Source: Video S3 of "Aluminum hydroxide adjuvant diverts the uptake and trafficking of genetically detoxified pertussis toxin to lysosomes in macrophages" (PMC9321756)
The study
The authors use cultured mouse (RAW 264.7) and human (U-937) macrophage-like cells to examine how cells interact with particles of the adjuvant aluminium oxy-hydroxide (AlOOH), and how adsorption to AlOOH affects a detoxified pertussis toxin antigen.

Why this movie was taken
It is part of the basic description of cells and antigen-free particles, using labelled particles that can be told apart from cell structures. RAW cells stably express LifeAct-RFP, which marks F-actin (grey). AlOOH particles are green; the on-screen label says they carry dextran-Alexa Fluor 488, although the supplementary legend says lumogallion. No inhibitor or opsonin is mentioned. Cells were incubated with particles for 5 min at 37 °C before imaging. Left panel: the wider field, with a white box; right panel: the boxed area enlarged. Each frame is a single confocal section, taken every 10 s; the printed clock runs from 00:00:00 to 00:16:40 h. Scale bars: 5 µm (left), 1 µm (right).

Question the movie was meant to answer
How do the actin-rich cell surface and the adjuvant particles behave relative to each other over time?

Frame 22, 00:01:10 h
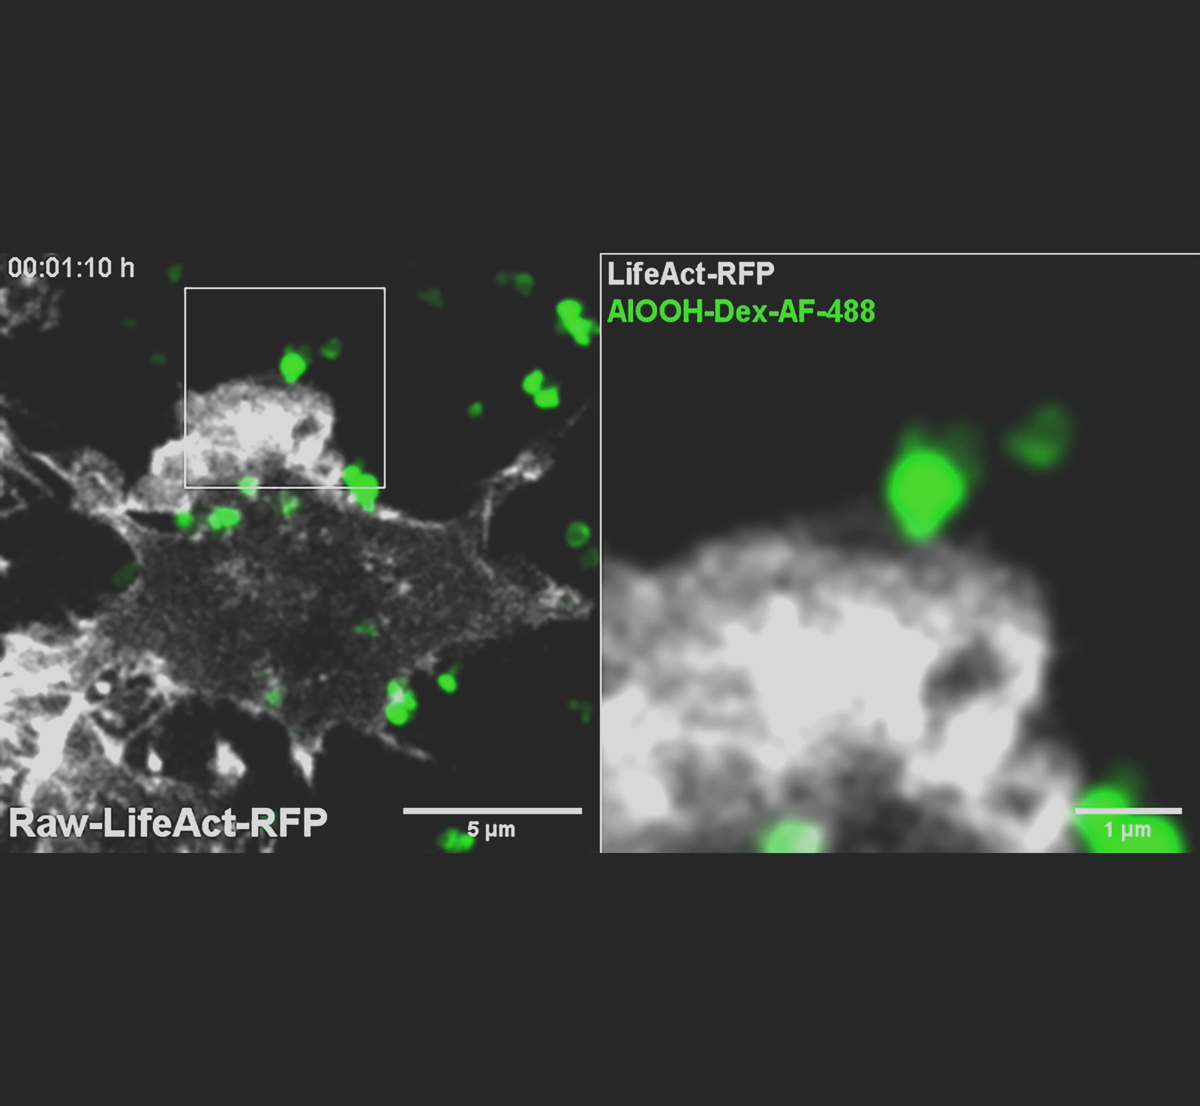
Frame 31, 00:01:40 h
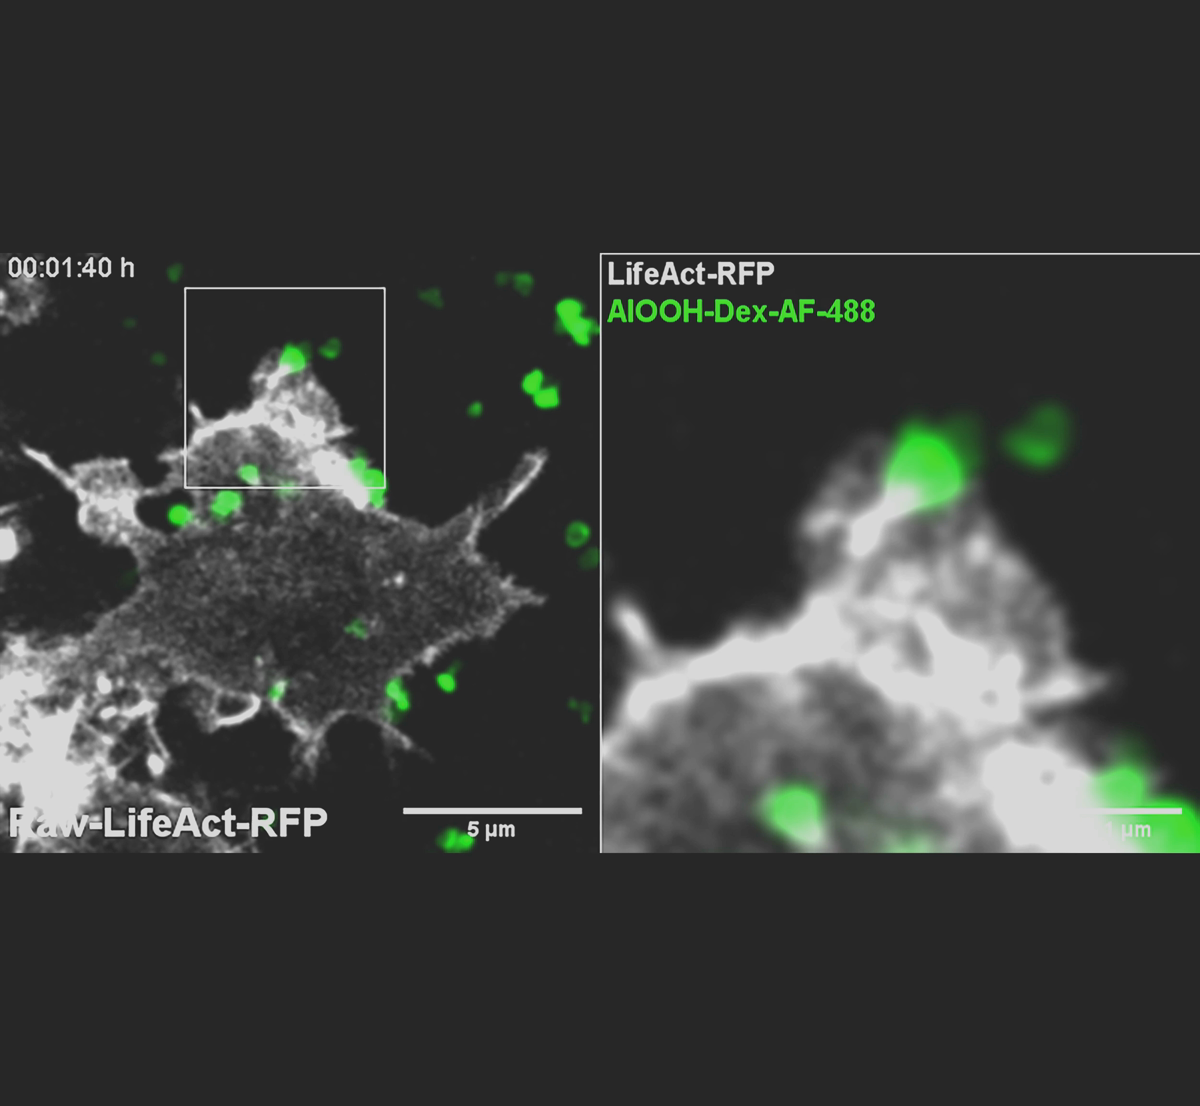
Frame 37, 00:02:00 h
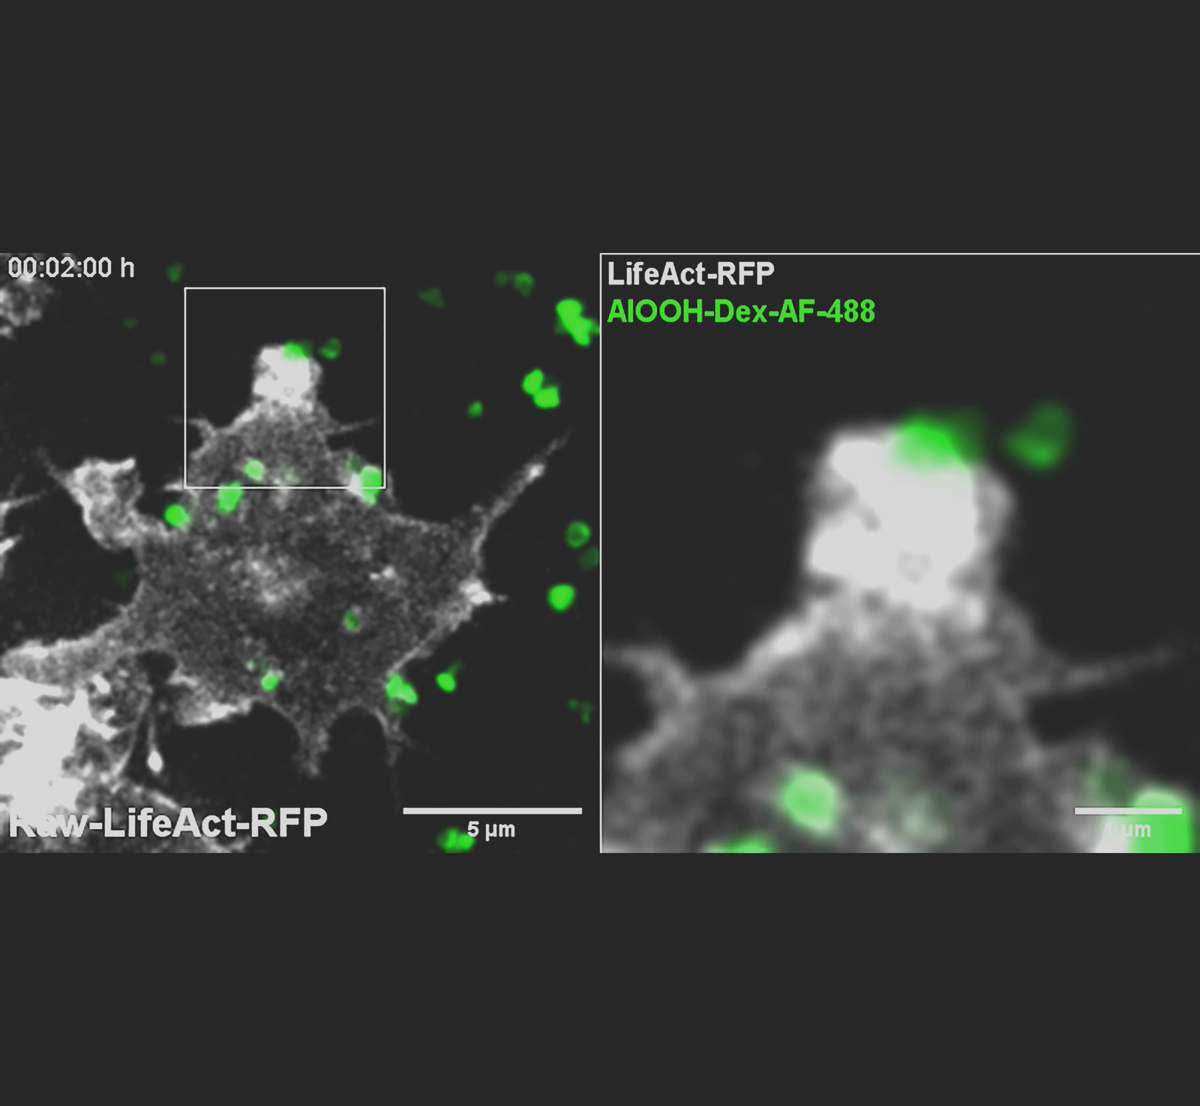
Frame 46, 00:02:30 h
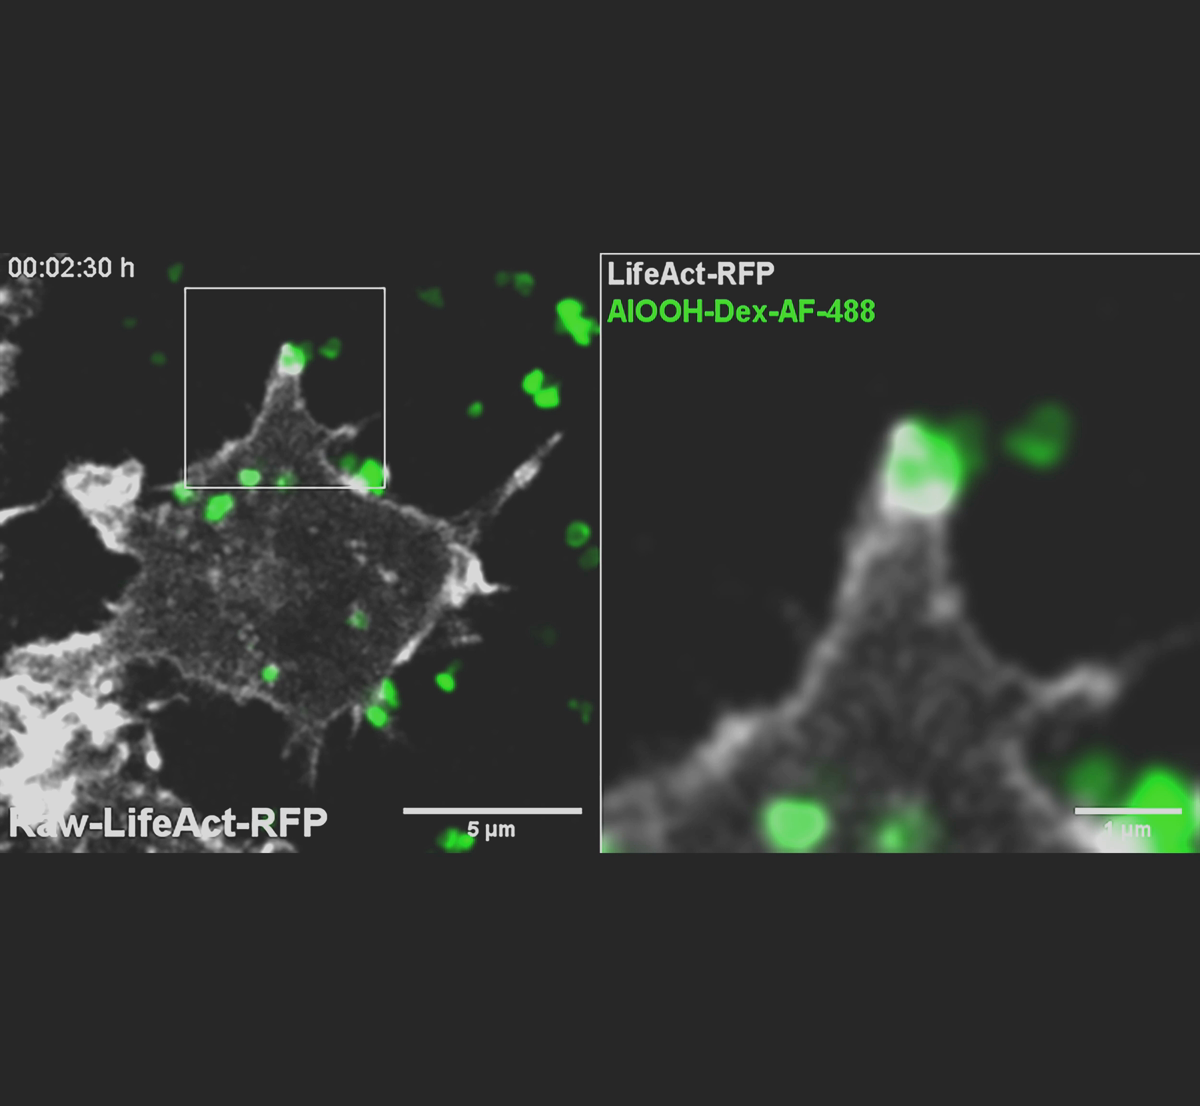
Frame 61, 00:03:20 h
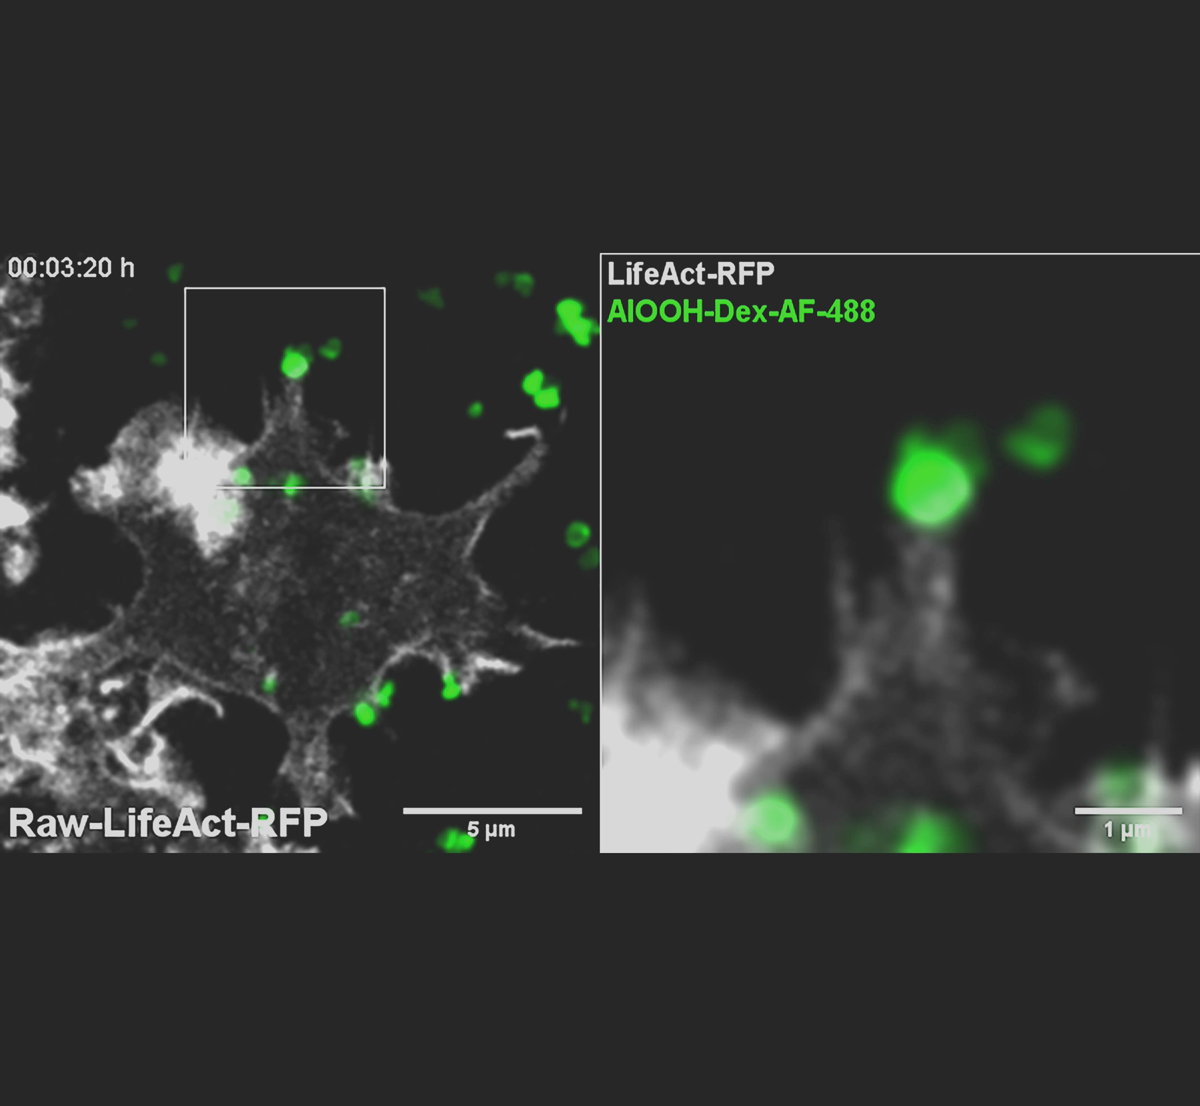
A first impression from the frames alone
Head-on contacts push or fail, while flanking or surrounding contacts are followed by capture. Seen: the larger particle is met largely from its cellward side at about 1:10-3:40, 4:30-5:10 and 6:30-6:40, and each time it stays, with outward shifts of only 0.1-0.2 µm in the first two. It travels cellward only after a sheet has risen beside and past it (9:00-10:10). The smaller particle is not carried by a filopodium shaft or by a thin arm ending on it, but moves after an actin-rich head surrounds it (12:20-14:10). Inference: capture may depend on membrane getting beside or behind a particle, where inward flow can pull, rather than on contact itself. Accumulated adhesion with time is the main alternative, and there are only two particles.

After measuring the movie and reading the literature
Touching a particle's side is not enough
A macrophage touched two adjuvant particles several times before drawing them in, and because both were also touched from the side for a while without being taken, the side of contact alone does not explain capture, although two particles cannot show what does.

First, the limits: two particles, one cell, one optical plane, and none of the tests that would settle cause (3D contact, adhesion, force, many encounters) can be run here. The first reader proposed that head-on contact fails and that flanking or surrounding contact captures. The order of events is largely right; the sorting is only partly right, and the cause cannot be told.

Two adjuvant particles lie still in front of the cell (smaller one, SD 0.005 µm). The larger is contacted in three early bouts and stays put in all three. Its actin-free far edge moves out by 0.13, 0.12 and 0.08 µm and largely returns, like an object held to the glass and nudged; that attachment is inferred. Bigger centroid shifts in the first bout are a display effect of actin hiding green.

The second and third bouts are near-side, as described. The first is not purely so: actin covers the near side and the left flank, up to 75% of a ring, and the particle is still released. Flanking also failed to give prompt capture in both particles. A sheet beside the larger slid it 0.46 µm sideways before it moved in from about 9:30. The smaller had its left side covered from 7:50 to 9:50, with part of its far side, and stayed out until actin enclosed it at about 12:20. So being beside a particle is not sufficient, 2 of 2.

A measurement favours the first reader in a narrower form. Far-side coverage was 0.0-0.1 in the first failed bout but 0.4-0.7 and 1.0 when the two particles began to move. Against it, the smaller had 0.4-0.6 for about 80 s without capture, and one IgG-coated S5 particle was drawn in 2.6 µm after far coverage of 0.0, though with actin at its side. S4 shows one-sided contact holding a floating particle. None is a clean test.

I favour trial and error, in which capture follows when adhesion outlasts retraction (about 45%). Getting behind the particle, and accumulated contact (about 260 and 280 s), both remain open.

The paper reports dragging and ruffle uptake of these particles, and its Fig 3a starts at about movie time 5:40, after the first failures. Moller et al. (PMC3791455) showed that filopodial contact alone does not dislodge bound bacteria and that a lamellipodium going underneath does. What is left is one release after partial coverage.

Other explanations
1. Getting behind/around decides (narrow form of the first reader's idea), about 25%. For: 2 of 2 captures followed substantial far-side coverage (0.4-0.7; 1.0), and 0 of 3 failed bouts of the larger had it. Against: the smaller had far side 0.4-0.6 plus full left side for about 80 s without capture; one opsonised S5 particle moved with far side 0.0 beforehand. Being beside as a sufficient condition is contradicted in 2 of 2 particles; as a necessary one it is not excluded.
2. Accumulated contact or loosening of the glass bond, about 20%. For: about 260 s (larger, to 8:50) and 280 s (smaller, to 12:00) of prior contact at one threshold; a 0.06 µm sideways offset persists after bout 1. Against: clear gaps between contacts; the larger otherwise returned; n=2.
3. Single-plane effect: actin above or below the particle only looks like covering or flanking, about 10%. It would undermine every coverage number here, for and against.

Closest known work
PMC3791455 (Moller 2013; opened at searched passages): filopodial contact alone did not displace surface-bound E. coli in any of their movies; pickup came only after a lamellipodium contacted, deformed and went underneath, then a cup formed. Same: thin contact does not move a surface-held target; broad membrane past it precedes capture. Differs: bacteria with specific CD48-FimH bonds. Left as new: one mineral particle released after near-side plus flank coverage and later taken by the same cell. Abstracts only: PMC2991294 (zipper model, cup shape), PMC7948798 (sinking versus cup), PMC6549298 (asbestos). Source PMC9321756 opened at searched passages.

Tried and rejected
Centroid displacement in bout 1: biased by actin overlap; far edge used. My first reading that bout 1 was a full wrap: withdrawn, far side only 0.0-0.1 and the reach measure was capped. My reading of S5 track 16 as a clean near-side capture: withdrawn, flank 0.5 and actin at its side during motion. Automated S5 scoring: not used as a rate (identity switches such as track 103, one plane, opsonisation differs by colour). Larger-particle positions after about 10:20 jump to neighbours; the smaller's mask is broken at 12:50-13:20.

